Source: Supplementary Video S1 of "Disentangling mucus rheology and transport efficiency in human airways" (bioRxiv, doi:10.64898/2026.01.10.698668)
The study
The authors grow human bronchial epithelium from primary cells of healthy donors at an air-liquid interface (culture medium below a porous membrane, air above). The cultures contain mucus-producing goblet cells and ciliated cells. They measure mucus transport, mucus mechanics and ciliary beating.

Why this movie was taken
To test a material much stiffer than mucus. A culture with stable mucus transport was washed with DTT and rinsed three times with PBS to remove its mucus, then a small piece of cross-linked PDMS, a solid elastomer (elastic modulus about 10^6 Pa; mucus about 1-10 Pa), was placed on the surface. A small volume of PBS (1.5 µL) was added on top; the exact moment relative to the first frame is not stated. Bright field, single panel, no fluorescent marker. The printed clock runs from 0.0 to 30.0 s over 301 frames (about 0.1 s apart). Scale bar 1 mm. Nothing in the frames is labelled; the round outlined object is presumably the PDMS, within the circular culture insert.

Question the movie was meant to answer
How does a stiff solid object behave on a mucus-free ciliated surface after slight rehydration?

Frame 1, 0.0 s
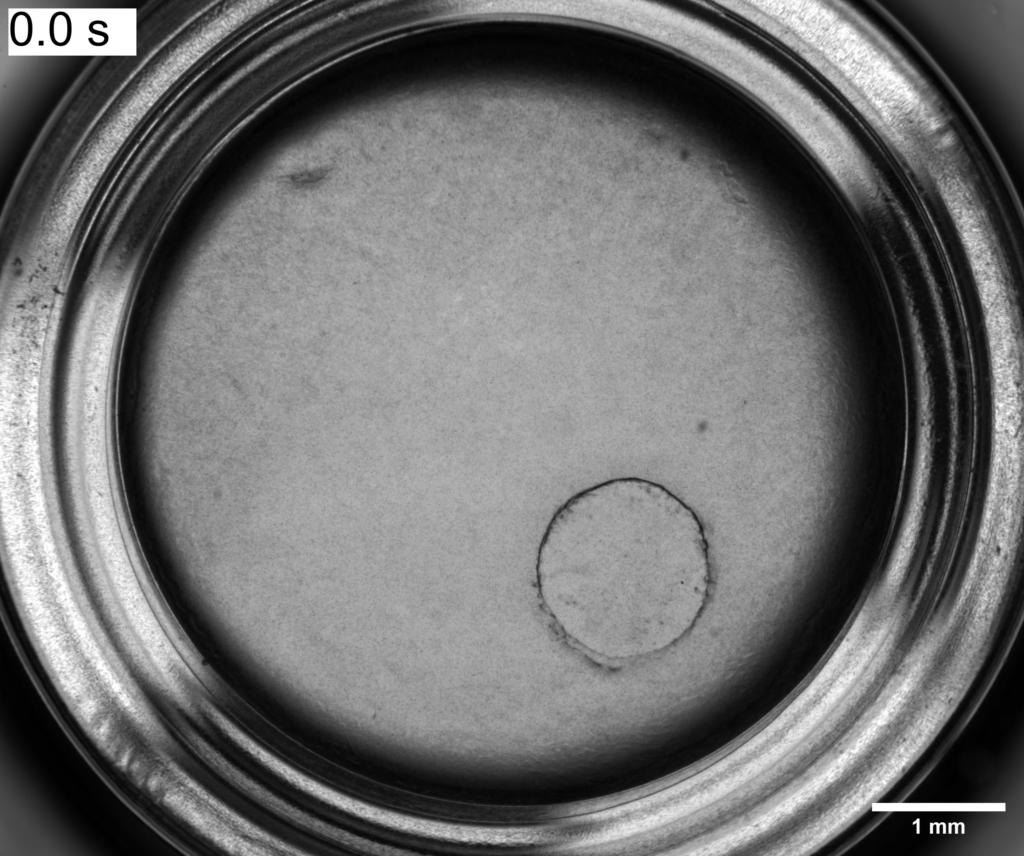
The human bronchial epithelium fills this insert, about 6 mm across, as a confluent sheet of ciliated and goblet cells fed from medium below and facing air above. Normally, goblet cells secrete mucins that hydrate into a soft gel, while cilia beat in the thin periciliary liquid beneath it, pushing the gel with their tips in the forward stroke and bending low on the return. In such cultures, neighbouring cells can align their beating, sometimes producing a swirl around the whole insert.

DTT cuts the disulfide bonds linking mucins, and the rinses should have carried away most of the gel. The PDMS disc replaces it as cargo. At about 1.3 mm across, it probably spans around ten thousand cells, so it averages their pushes and, being far too stiff to deform under them, can only move or turn as one body. Whether it does depends on cilia having enough liquid to beat and slide beneath it, which the added PBS may supply.

The epithelium now looks continuous and evenly textured, with no obvious mucus mass, and the disc rests off-centre, clear of the wall. Individual cilia are unresolved, and a single frame cannot tell whether the disc is stuck or already moving.

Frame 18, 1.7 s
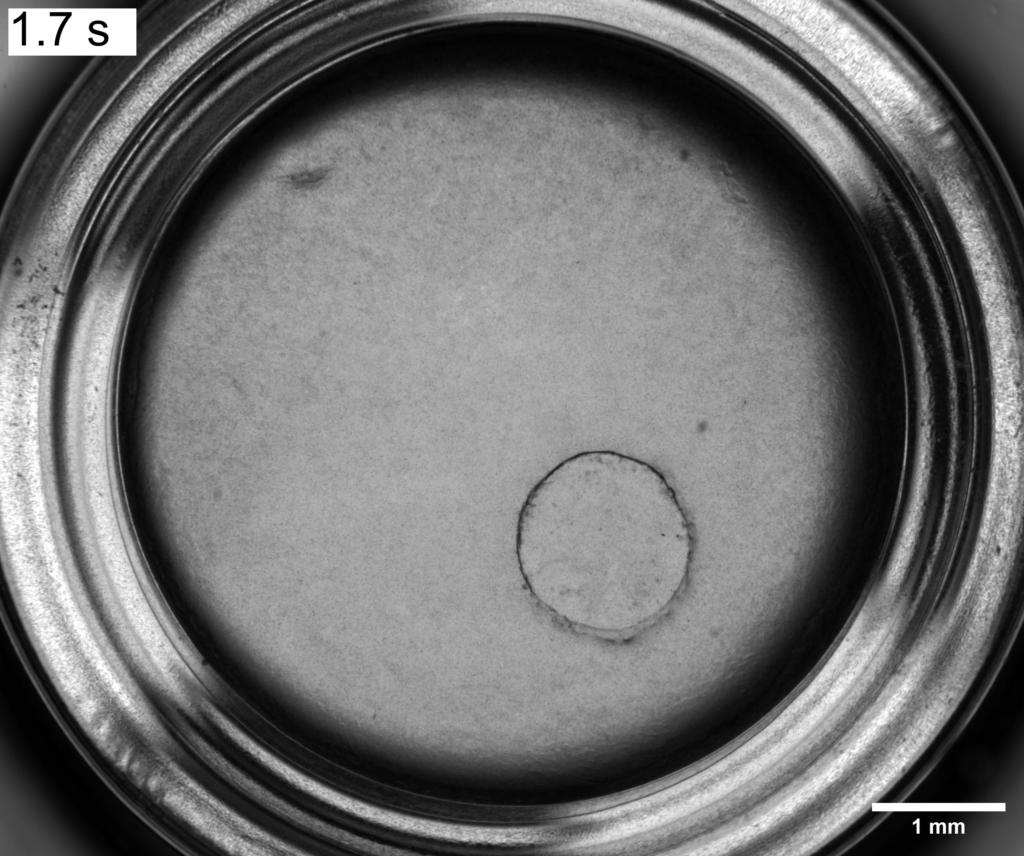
The PDMS disc is free and being carried: it moves about 0.26 mm toward the middle of the insert in 1.7 s, roughly 150 µm/s, with no obvious pause. It also turns counterclockwise by nearly 20°, as its surface specks and ragged rim swing round while its outline keeps its shape. Marks fixed on the epithelium stay put, so this is not stage drift.

The liquid on the epithelium moves too. Faint drifting specks circle counterclockwise around a point to the left of the disc's path and well off the insert's centre, at about 200 µm/s close in and 500 µm/s beyond 0.8 mm. Coordinated ciliary beating probably drives this swirl: in other washed cultures, beads in PBS circle over patches where the beats are circularly ordered (PMC5799192). Flow left over from adding PBS should die within milliseconds in a film tens of micrometres deep.

The disc's right flank faces the faster liquid, so a rigid body averaging these pushes should travel and spin as seen. Whether cilia touch it or act through the film is unresolved.

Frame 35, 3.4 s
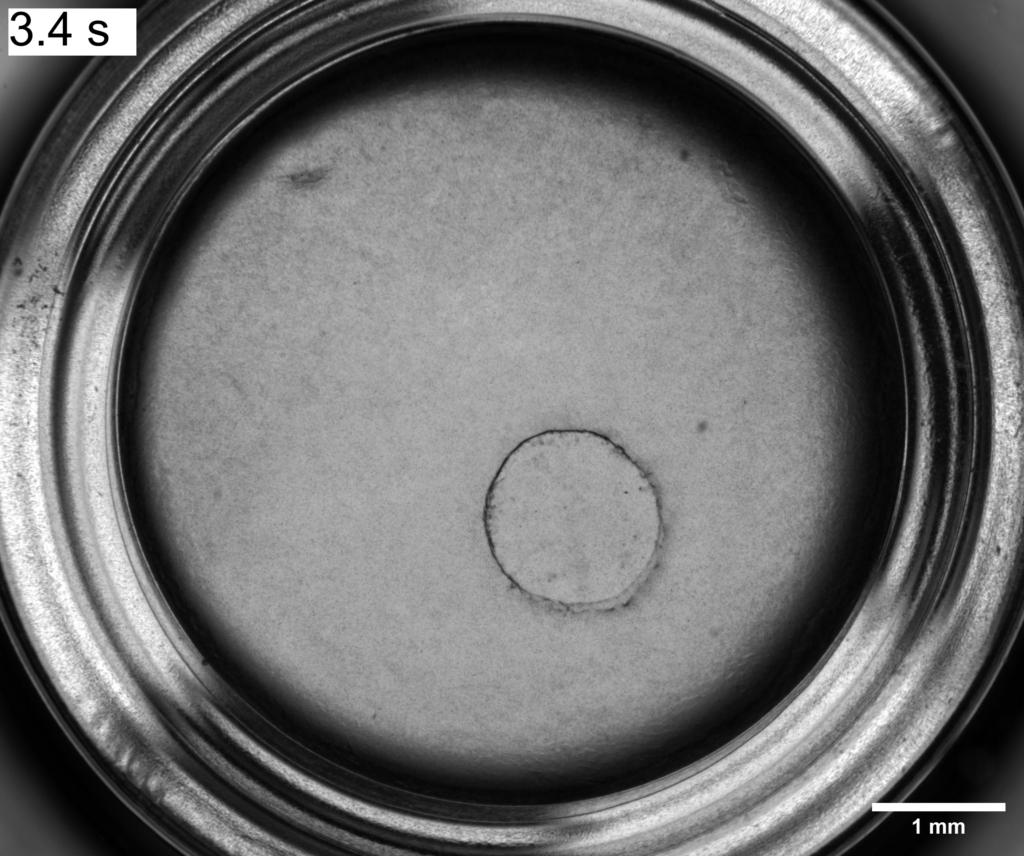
The epithelium keeps driving the PDMS disc without slowing: the disc covers about 0.30 mm in 1.7 s, roughly 175 µm/s against 150 before, and turns about another 20° counterclockwise. The drifting specks also keep circling counterclockwise at about 500 µm/s away from the core of the swirl. A single spreading push from the PBS drop would do neither, so the drive is probably sustained ciliary beating.

Spin carries the rim at about 130 µm/s. The flank on the right of the disc's path therefore moves near 300 µm/s over the cells, while the opposite flank moves only about 50. This fits the liquid around it, which is fast on the right and slow on the left, near the core; cells gripping the slow side could add to the torque. The disc travels at about a third of the outer liquid's speed, so it probably averages over slow regions or drags on the cilia beneath.

The disc's centre is now about 0.9 mm from the insert's centre, down from 1.2 mm. Its still mostly inward travel fits the off-centre swirl.

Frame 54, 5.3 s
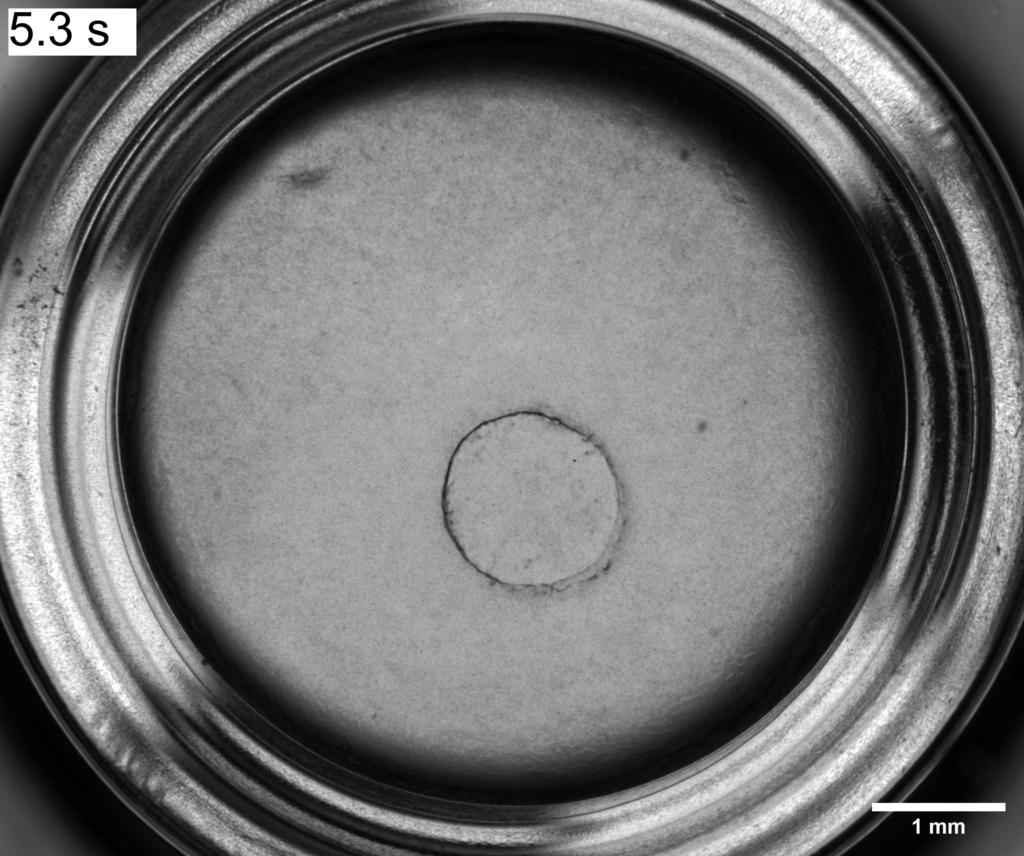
The epithelium still drives the disc steadily: it travels about 0.35 mm in 1.9 s, near 185 µm/s, while turning about 17° counterclockwise. The travel has not faded over five seconds, which further favours continuous ciliary work over a one-off push from the PBS drop. The spin has begun to slow, from about 11 to 9° per second.

The heading also changes. The disc's centre moves from 0.9 to about 0.7 mm from the insert's centre, but its travel is now as much sideways as inward, so its path bends counterclockwise, the same sense as its spin. A disc carried by rotating transport should do both. The drifting specks circle counterclockwise around a core about 1 mm to the left of the path, between the disc and the wall, so the disc is following a real off-centre swirl. A swirl centred on the insert fits poorly: this sideways drift runs clockwise around the insert's centre.

If the disc stays in this swirl, its path should keep curving back toward the wall. Uneven grip on a rigid disc may still add to the spin.

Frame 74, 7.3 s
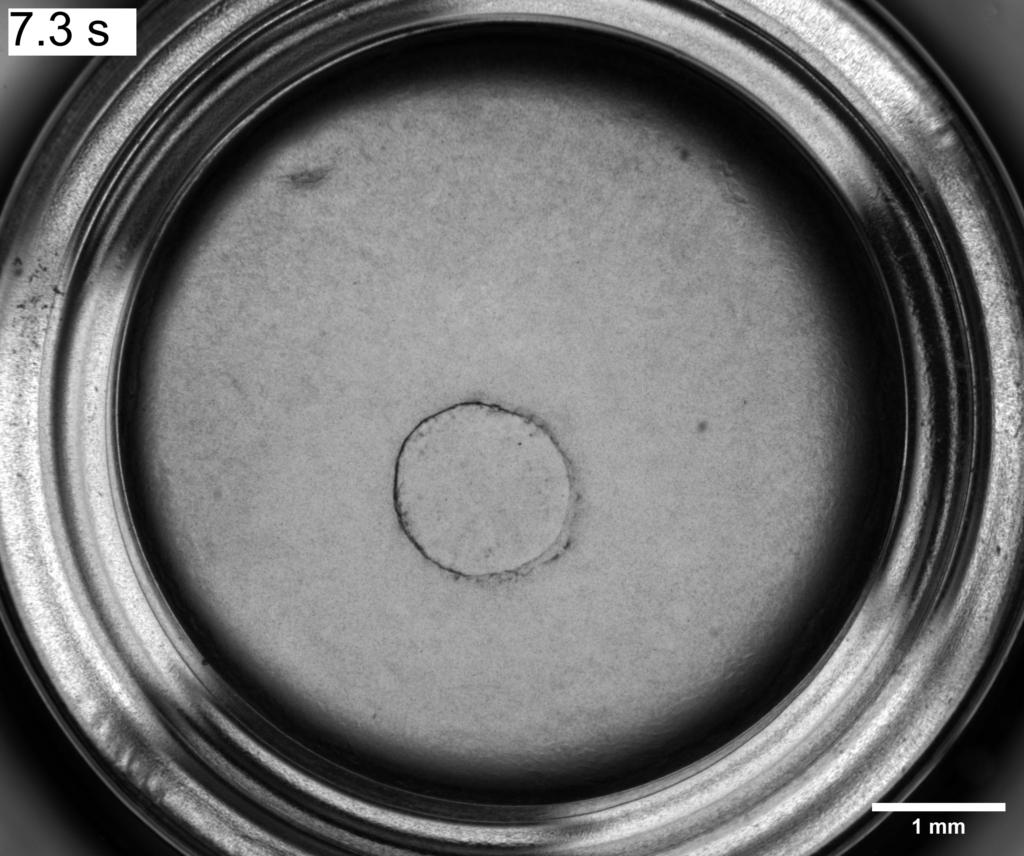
The epithelium keeps transporting the disc smoothly but now spins it much less. The disc covers about 0.38 mm in 2.0 s, roughly 190 µm/s, yet its specks turn only about 8° counterclockwise, against 17° previously. The two flanks therefore travel at more similar speeds over the cells, about 240 and 140 µm/s. Probably the disc has reached a patch where the pushes are better matched across its width, so more of them add to travel than to turning.

The heading has swung further sideways and the inward drift has almost stopped: the disc stays 0.6–0.7 mm from the insert's centre, moving clockwise around it. This is not a clockwise circulation. Specks in the liquid still run counterclockwise around the off-centre core and along the margin, so the disc is passing between the insert's centre and the core, on the core's counterclockwise stream. It is now about 1.2 mm from the core, where the liquid moves at several hundred µm/s. Because the path bends more than the disc turns, the swirl does not simply carry the disc round like a fixed wheel. Uneven grip could contribute.

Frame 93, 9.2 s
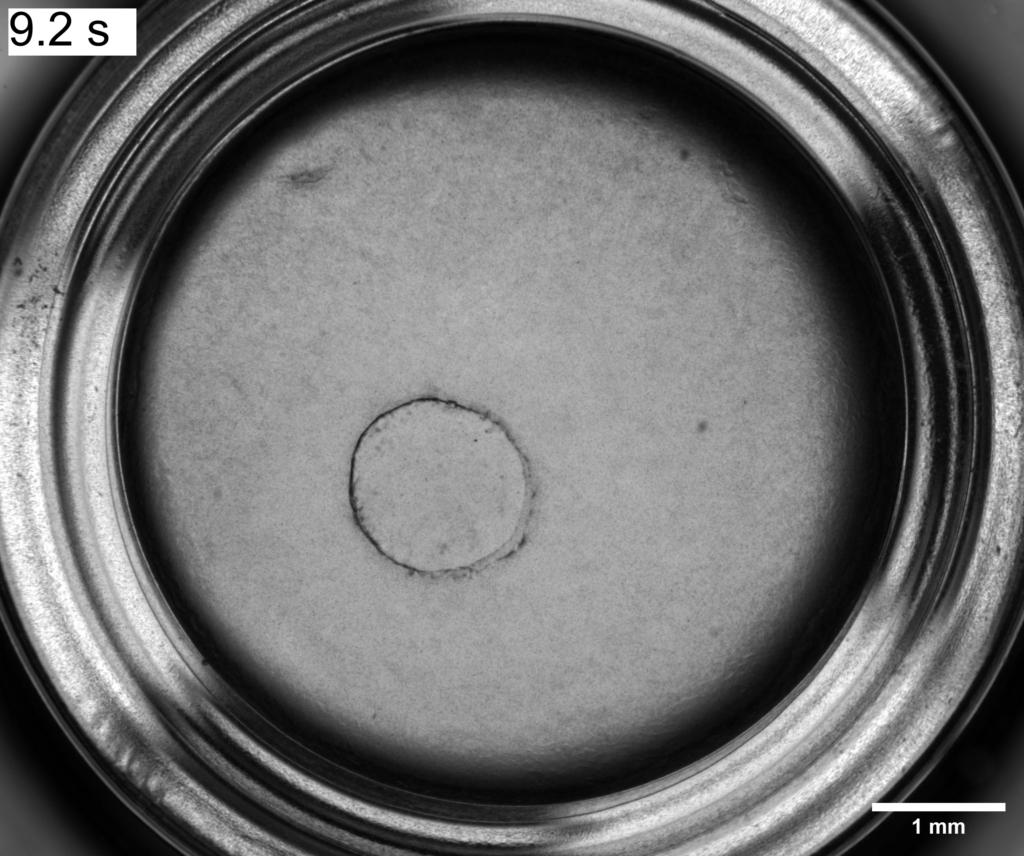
The epithelium keeps carrying the PDMS disc at a steady pace but has stopped turning it. The disc travels about 0.35 mm in 1.9 s, roughly 180 µm/s without a visible pause, while its specks and rim knots hold their orientation to within about a degree. Both flanks now cross the cells at almost the same speed, so the net torque is close to zero and the combined force goes into travel.

The liquid beside it is not so even. Specks outside its right flank stream past at about 650 µm/s along its path, while the core-facing side is slower or even runs back. Drag from this liquid alone should still spin the disc counterclockwise, so ciliary contact or grip beneath it probably supplies an opposing torque.

The path is nearly straight, and the disc drifts outward, from about 0.6 to 0.8 mm from the insert's centre, as expected for something moving away along the off-centre swirl. The spin's decay without loss of speed suggests local differences in beating or grip rather than a general weakening of the drive.

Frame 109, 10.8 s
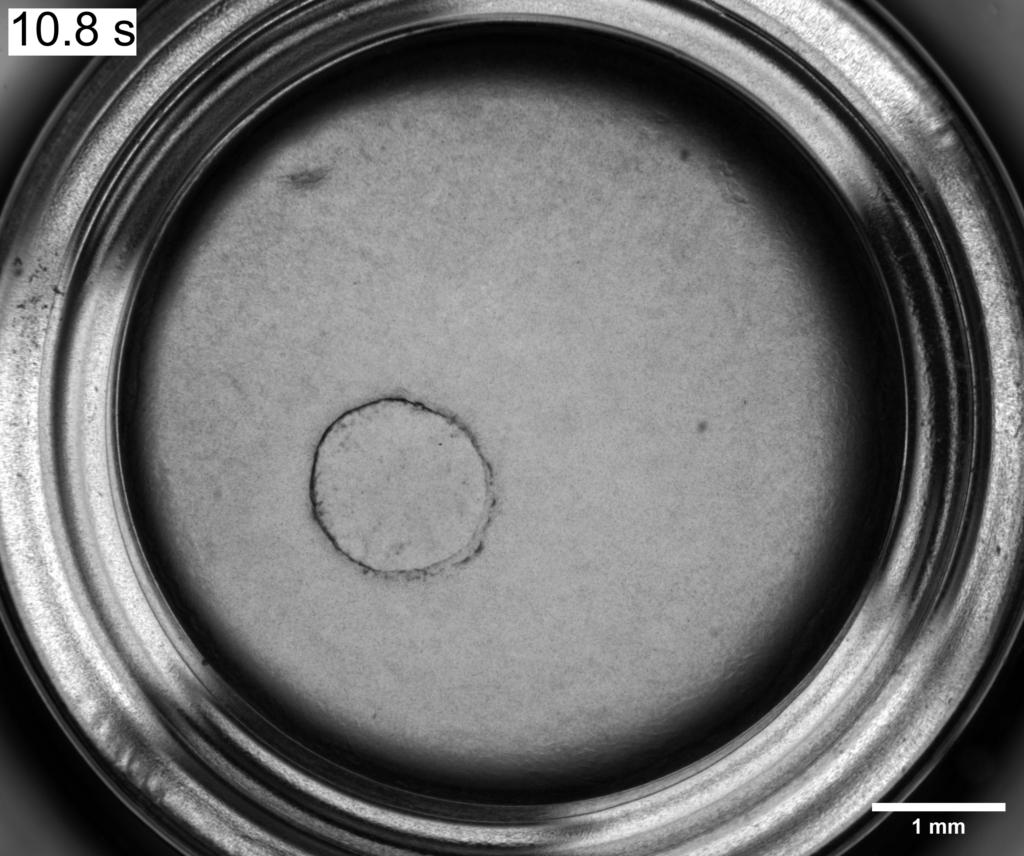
The epithelium continues to push the PDMS disc steadily along a nearly straight line, but its small net torque has reversed. The disc covers about 0.30 mm in 1.6 s, roughly 185 µm/s, and drifts from 0.8 to 1.0 mm from the insert's centre. It has no visible pause as it passes over fresh cells.

That steadiness needs an ongoing force. If the film beneath is micrometres thick, viscous drag would stop the disc within milliseconds, so it cannot be coasting on an earlier push. The speed is plausible for ciliary drive: in similar cultures mucus reaches about 200 µm/s at the edge of the chamber (PMC5799192), and model estimates put airway ciliary tips near 1 mm/s (PMC5845650). Cilia beating out of phase could keep up this smooth glide, directly or through the circling liquid.

The specks and rim knots turn together by about 4–5° clockwise, so the left flank now crosses the cells slightly faster than the right. The liquid around the disc still circles counterclockwise. The reversal therefore probably comes from cilia or grip beneath the disc, and a change of sign fits local differences along the way better than a fixed asymmetry in the disc itself.

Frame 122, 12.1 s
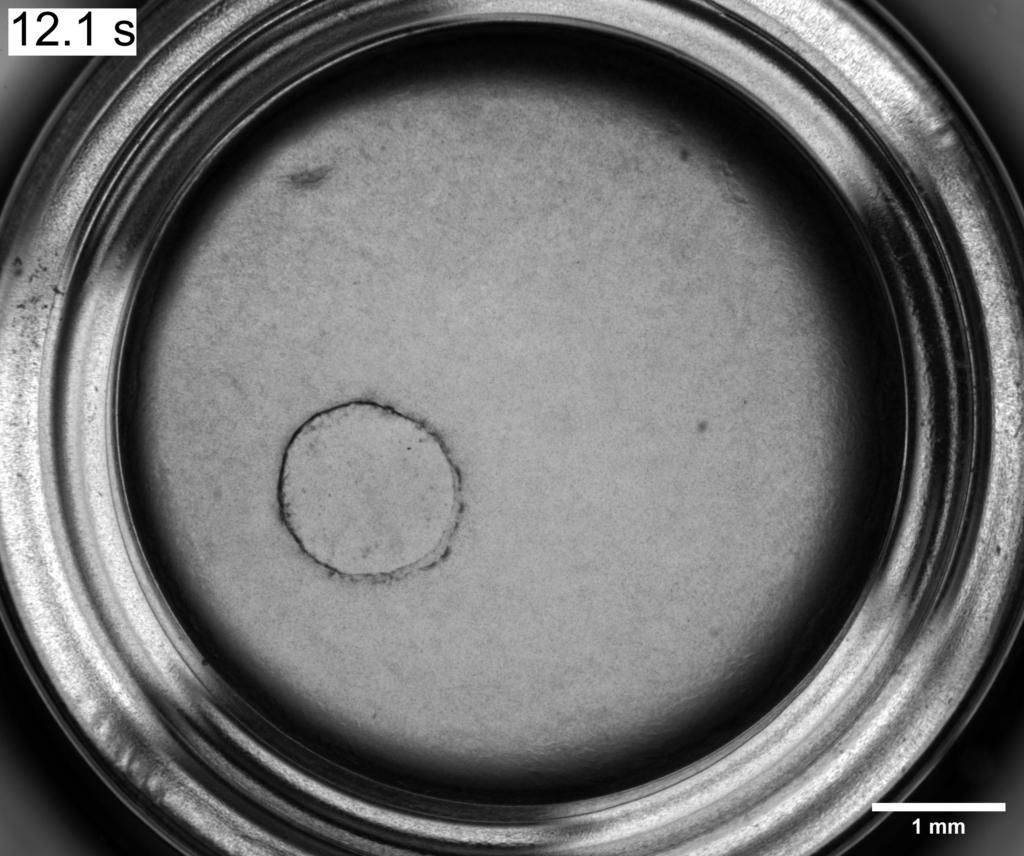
The epithelium keeps delivering a sideways drive that is almost matched across the disc. The PDMS covers about 0.25 mm in 1.3 s, near 190 µm/s and without a pause. The clockwise turn is dying away: only about 1° is added here, bringing the total since 8 s to about 7°. Torque has therefore crossed zero, run weakly clockwise and is returning to zero, while travel hardly changed.

The disc has now crossed roughly 2 mm of epithelium at a nearly constant speed, so cilia in quite separate patches probably supply similar drive even where their directions differ. It drifts outward from 1.0 to about 1.25 mm from the insert's centre, having started about 1.5 mm out on another side. Back then it moved inward at a similar speed, which argues against a simple, symmetric pull from the liquid meniscus at the wall. A directional beating pattern across the sheet fits better, and specks in the surface liquid still trace its counterclockwise swirl, at about 750 µm/s away from the core. About 1 mm of epithelium still separates the disc from the wall.

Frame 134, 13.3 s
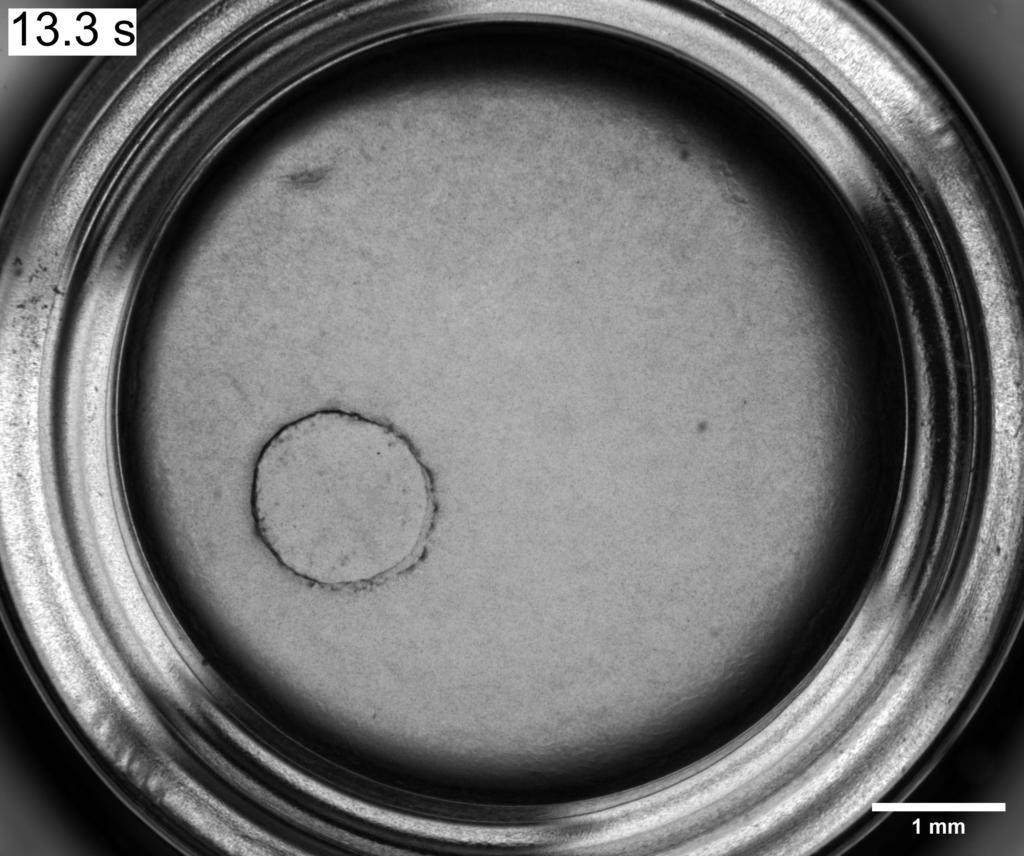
The epithelium still supplies a steady drive, but its pushes no longer balance quite so well across the PDMS disc. The disc covers about 0.22 mm in 1.2 s, again near 180 µm/s and in even steps, while its specks and rim knots turn together by 4–5° counterclockwise. The turn is small but shows on several marks and reverses the weak clockwise turn of the previous seconds. It adds about 40 µm/s on one flank and removes it on the other, so the right side of the path crosses the cells near 220 µm/s and the left near 140.

The disc has probably reached cells whose beat strength or direction differs across its width. Its spin has now changed sign twice over different cells while the disc stayed the same, so uneven grip by one part of its ragged rim cannot be the whole cause.

Travel is mostly outward, from about 1.25 to 1.45 mm from the insert's centre. With about 0.85 mm still to the wall, the disc neither speeds up nor slows, so the wall meniscus has no obvious effect yet.

